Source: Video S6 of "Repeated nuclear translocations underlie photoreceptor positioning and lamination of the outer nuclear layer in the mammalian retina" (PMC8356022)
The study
The authors film rod and cone photoreceptor nuclei in explanted mouse retinas and use drugs and gene knockdown to test which parts of the cytoskeleton matter for nuclear position.

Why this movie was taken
It is part of the basic description of the rod microtubule cytoskeleton, without drug treatment. Retina was electroporated at P0.5 with Nrl.EB3-tdTomato, expressed in rods, and cultured for 4 days. Red is EB3-tdTomato, which binds microtubule plus ends. The view is the peri-nuclear fork, where microtubule bundles wrap around the nucleus of a rod within the tissue; the nucleus itself is not labelled. Single panel, two-photon imaging, 15 s intervals. The white arrowhead was added by the authors to mark a bright focus. The clock is hh:mm:ss; the usable frames run from 00:01:45 to 00:03:30. Scale bar 2 µm. The apical-basal orientation is not stated for this movie.

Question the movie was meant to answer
Do EB3-labelled foci near the rod nucleus change position over time, and if so, in which direction?

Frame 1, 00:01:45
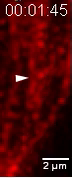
This young rod, about four days after electroporation, keeps its nucleus in a slender cell body, and its microtubules have to part around that nucleus, forming the peri-nuclear fork. Microtubules generally grow by adding tubulin at their plus ends, where EB3 binds the newly added, GTP-like lattice and falls off as it matures, so a growing tip carries a short comet. In other cells, plus-end orientation sets which way dynein and kinesins carry cargo, and both motors can also pull on nuclei. The movie asks whether EB3 foci beside the nucleus shift, and toward which side.

At this moment EB3-tdTomato marks many foci roughly half a micrometre across, strung along fainter strands, including an oblique strand bordering a dark region. The foci are probably plus ends. The strands fit bundled microtubules, with EB3 perhaps weakly coating the lattice when overexpressed, though crowded tips or soluble EB3 could look similar. The arrowhead points at a strand with a compact focus about 1 µm beyond its tip, among the brightest along the fork. Dark gaps may be nucleus or unlabelled neighbours; without a nuclear marker I cannot say which.

One frame cannot reveal growth or polarity. EB3 comets average 0.07–0.08 µm/s in cultured retinal ganglion cells [PMC12876149] and about 0.08–0.11 µm/s in zebrafish sensory axons [PMC5397401]. At such speeds a tip would travel 1.1–1.7 µm between 15 s frames, farther than the spacing of many foci here, so following one tip will need caution.

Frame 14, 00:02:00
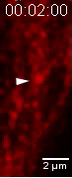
The rod's EB3 pattern is reshuffling while the layout of the fork mostly holds, as expected if growing plus ends turn over on longer-lived bundles. The focus beyond the arrowhead now covers roughly twice the area and is slightly brighter, although the field as a whole is about 12% dimmer. If it is the same object, it has moved about 0.3 µm, mainly along the fork, toward the end where the outer oblique strand slants inward. Whether that end is apical or basal is unknown. The authors shifted their arrowhead by a similar amount the same way, so this focus, rather than the strand in between, is probably their target.

That is about 0.02 µm/s, roughly a quarter of comet speed in cultured retinal neurons. It could be a slowly growing tip, several tips clustering, or a different comet arriving between frames. The growth of the focus could mean more EB3-bound ends, or a focus shift. Elsewhere foci appear along a neighbouring strand and the outer strand dims, but I cannot match these spots individually, so one step does not establish a shared direction.

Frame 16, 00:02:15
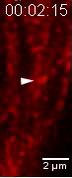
The rod's strands part in this interval: a long dark gap that was narrow and faint at 00:02:00 becomes darker and widens from about 0.7 to 1 µm on the arrowhead's side of the fork, with a clearer strand along its far edge. A nuclear edge or an unlabelled neighbour coming into the focal plane would look like this, and so would bundles bowing apart; no nuclear marker separates them.

The marked EB3 focus does not continue along the fork. If it is the same object, it shifts about 0.3 µm sideways, toward the outer strand, with almost no advance along the axis, and becomes less round. The outer strand does not shift sideways with it, so simple sample drift is a poor explanation. A growing tip could follow a bundle that curves here, but the step is smaller than the focus itself. One tip fading while a neighbour brightens, or a slight focus change, would look the same. The earlier along-fork step gains no support as steady growth.

Elongated foci now stand out along the outer strand that had dimmed, while several earlier foci fade. This fits plus-end turnover on persisting bundles, although strands entering or leaving focus probably contribute. No common direction emerges.

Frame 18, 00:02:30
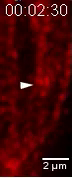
The rod's marked EB3 accumulation stays near the same stretch of the fork but comes apart into a side-by-side pair, joined by a distinct third focus just under 1 µm further along. Side-by-side spots fit plus ends on neighbouring microtubules in a bundle better than one advancing comet. The pair's centre has moved only 0.1–0.2 µm, toward the end where the outer strand slants inward, although the authors' arrowhead moved 0.3–0.4 µm that way. The third focus may be new, or EB3 signal already there that has become more compact.

On the outer strand, two elongated foci could each have advanced 0.7–1 µm in that same direction, about 0.05–0.06 µm/s, but matching them differently would reverse one step. Elsewhere, more foci have their nearest counterpart behind than ahead, so this interval shows no shared direction.

The dark gap keeps opening, to about 1.3 µm wide and nearly 5 µm long in view, and the strand on its marked side is now more continuous, without the crosswise focus seen earlier. With so much changing at once, movement of the bundles or of the focal plane may contribute alongside plus-end turnover.

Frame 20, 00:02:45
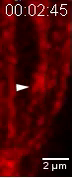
The rod's marked EB3 signal gathers into one elongated mass, roughly 1.3 µm long, where a side-by-side pair had been, and the separate focus just ahead of it is gone. Plus ends on neighbouring microtubules may have bunched together, or the bundle may have tilted into the focal plane. The mass has shifted about 0.25 µm toward the widening dark gap, with little net advance along the fork, and the arrowhead also moved mostly sideways. Across five time points, this signal looks more like a lingering accumulation of plus ends than one steadily travelling comet.

On the opposite side of the gap, a strand that was faint and broken fills in as a nearly straight line about 6 µm long and roughly half again as bright. Such a long strand more likely came into focus or bundled than grew within 15 s. The gap, at its widest so far at about 1.6 µm, looks flanked like a fork, but it is much narrower than a rod nucleus, about 5 µm across [PMC6738595], so at most it could be a nuclear edge.

On the outer strand, one focus replaces two; depending on the match, it advanced about 0.6 µm or retreated similarly, so no direction can be read from it.

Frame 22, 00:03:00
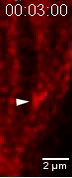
The rod's marked EB3 accumulation makes its first large step along the fork, shifting about 1.2 µm toward the end where the outer strand slants inward, and the authors' arrowhead follows by about 1.1 µm. If it is the same object, that is roughly 0.08 µm/s, matching EB3 comets in cultured retinal ganglion cells [PMC12876149], so my view of it as a lingering accumulation is weakened: pauses broken by an advance now fit better. It also tightens into an oblique wedge, which could be several tips advancing together, a bundle sliding under motor force, or a new cluster replacing one that faded.

The rest of the field does not make the same shift, so drift of the whole tissue is unlikely. The dark gap beside the signal does change, though: it narrows to about 1.3 µm and its end near the signal appears to extend the same way, so a change in the fork's shape could carry part of the step. The long straight strand across the gap breaks into separate foci, and the outer strand loses its prominent focus and becomes beaded further back. Such widespread change suggests some focus shift alongside plus-end turnover. The marked signal now supports a direction, but its neighbours do not show that direction is shared.

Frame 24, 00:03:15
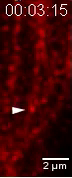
The rod's marked EB3 accumulation shrinks from an oblique wedge to a compact focus about 0.4 µm across, further toward the end where the outer strand slants inward. The authors' arrowhead moves about 0.7 µm, mostly that way and partly toward the gap side. If the focus came from the wedge's centre, it advanced about 0.9 µm, near 0.06 µm/s; if from its leading tip, only about 0.25 µm.

A weaker focus remains behind and to the side, as if the wedge had split. The wedge was therefore probably several plus ends, some of which have lost EB3 or left the focal plane while one stays bright. A focus just over 1.5 µm ahead barely moves, which again argues against tissue drift.

Two consecutive advances support net movement in one direction, with pauses, for this signal. Elsewhere, the strand on the marked side of the gap becomes brighter and beaded, but its foci cannot be matched well enough to show a shared direction.

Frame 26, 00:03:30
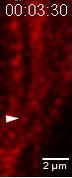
The rod's marked EB3 signal can no longer be followed with confidence. The focus beside the authors' arrowhead lies about 1 µm from the previous one, 0.8 µm of it along the fork toward the end where the outer strand slants inward, which would be about 0.07 µm/s. But it is faint, weaker than about three quarters of the foci in view, and a brighter focus sits only about 0.5 µm behind the previous position. The bright signal may have advanced while losing EB3 or leaving the focal plane, or it may have slipped back, or faded while unrelated ends appeared nearby. A third advance therefore rests on the authors' arrowhead; if every match holds, the signal has covered about 3.4 µm along the fork.

The neighbours still do not settle polarity: the focus ahead could have advanced about 0.6 µm or slipped back slightly. Beside the main gap, one strand becomes smoother and broader, the other gains bright foci, and both lie closer together, narrowing the gap to about 0.7 µm, roughly the width it had before it opened. A focus shift or bundle movement could explain this, so it does not show nuclear motion. One signal probably has a direction, apical or basal unknown; a shared direction remains unproven.

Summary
In a rod, microtubules have to divide around the nucleus, forming a peri-nuclear fork. EB3 normally binds growing plus ends, so their direction can indicate track polarity for dynein and kinesin. Here, EB3-tdTomato foci reshuffled between frames along strands that kept a roughly similar layout, which fits plus-end turnover on longer-lived bundles, although focus shifts probably contributed.

The marked signal moved only about 0.6 µm along the fork from 00:01:45 to 00:02:45, while enlarging, splitting into a pair at 00:02:30 and merging into an elongated mass. It then advanced about 1.2 µm by 00:03:00 as an oblique wedge, shrank to a compact focus farther along at 00:03:15, and was barely traceable at 00:03:30. Several plus ends pausing and advancing could explain this, as could bundle sliding or replacement of one cluster by another. Meanwhile the dark gap beside the signal opened from about 0.7 to 1.6 µm by 00:02:45 and closed again to 0.7 µm by 00:03:30. Without a nuclear marker this cannot be read as nuclear movement.

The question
Partly. The marked EB3 signal changes position, with net displacement toward the end where the outer strand slants inward: about 2.6 µm along the fork by 00:03:15, averaging 0.03 µm/s, or 3.4 µm if the last match holds. The best evidence is 00:02:45 to 00:03:15, when the signal stays the brightest focus along the fork and advances about 2 µm while the rest of the field does not shift alike. Evidence before 00:02:45 is weak, and at 00:03:30 a brighter focus lies behind, so that match depends on the authors' arrowhead. Other foci change too, but their nearest matches between frames split almost evenly between forward and backward (80 against 71), and 15 s sampling makes many of those matches chance. A shared direction, and hence the fork's overall polarity, is unproven. Plus ends in mature photoreceptors lie at the synaptic, basal side [PMC12250476], but the orientation of this view is not given, so I cannot call the movement apical or basal.

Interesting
1. The marked signal lingers at about 0.01 µm/s, then advances at about 0.07 µm/s from 00:02:45 to 00:03:15, close to EB3 comets in cultured retinal ganglion cells [PMC12876149]. Growing ends may pause near the nucleus, or a bundle may slide. Confidence is low to moderate. Imaging EB3 every 1–2 s with photoactivated tubulin would separate growth from sliding.

2. This signal forms a pair (00:02:30), a mass (00:02:45), a wedge (00:03:00), then a compact focus with weaker signal behind (00:03:15). Plus ends may cluster within a bundle and later separate. Confidence is moderate that several ends contribute, but low for coordinated growth. Faster, higher-resolution volumes at low EB3 expression would test this.

3. The dark gap opens and closes within about 75 s, and the marked signal sits at its edge while it does. A nuclear edge or neighbouring cell may pass through the focal plane, or the bundles may bow apart and return. Confidence is high that the gap changes and low for any cause. A nuclear label imaged in volumes would decide.

4. EB3 signal where strands converge, at the end the marked signal approaches, is 1.5–1.9 times the field average at every time point. Plus ends may accumulate where the fork rejoins, or bundles or neighbouring rods may overlap there. Confidence is low. Sparse labelling with nuclear and apical centrosome markers would distinguish these and supply the missing orientation.

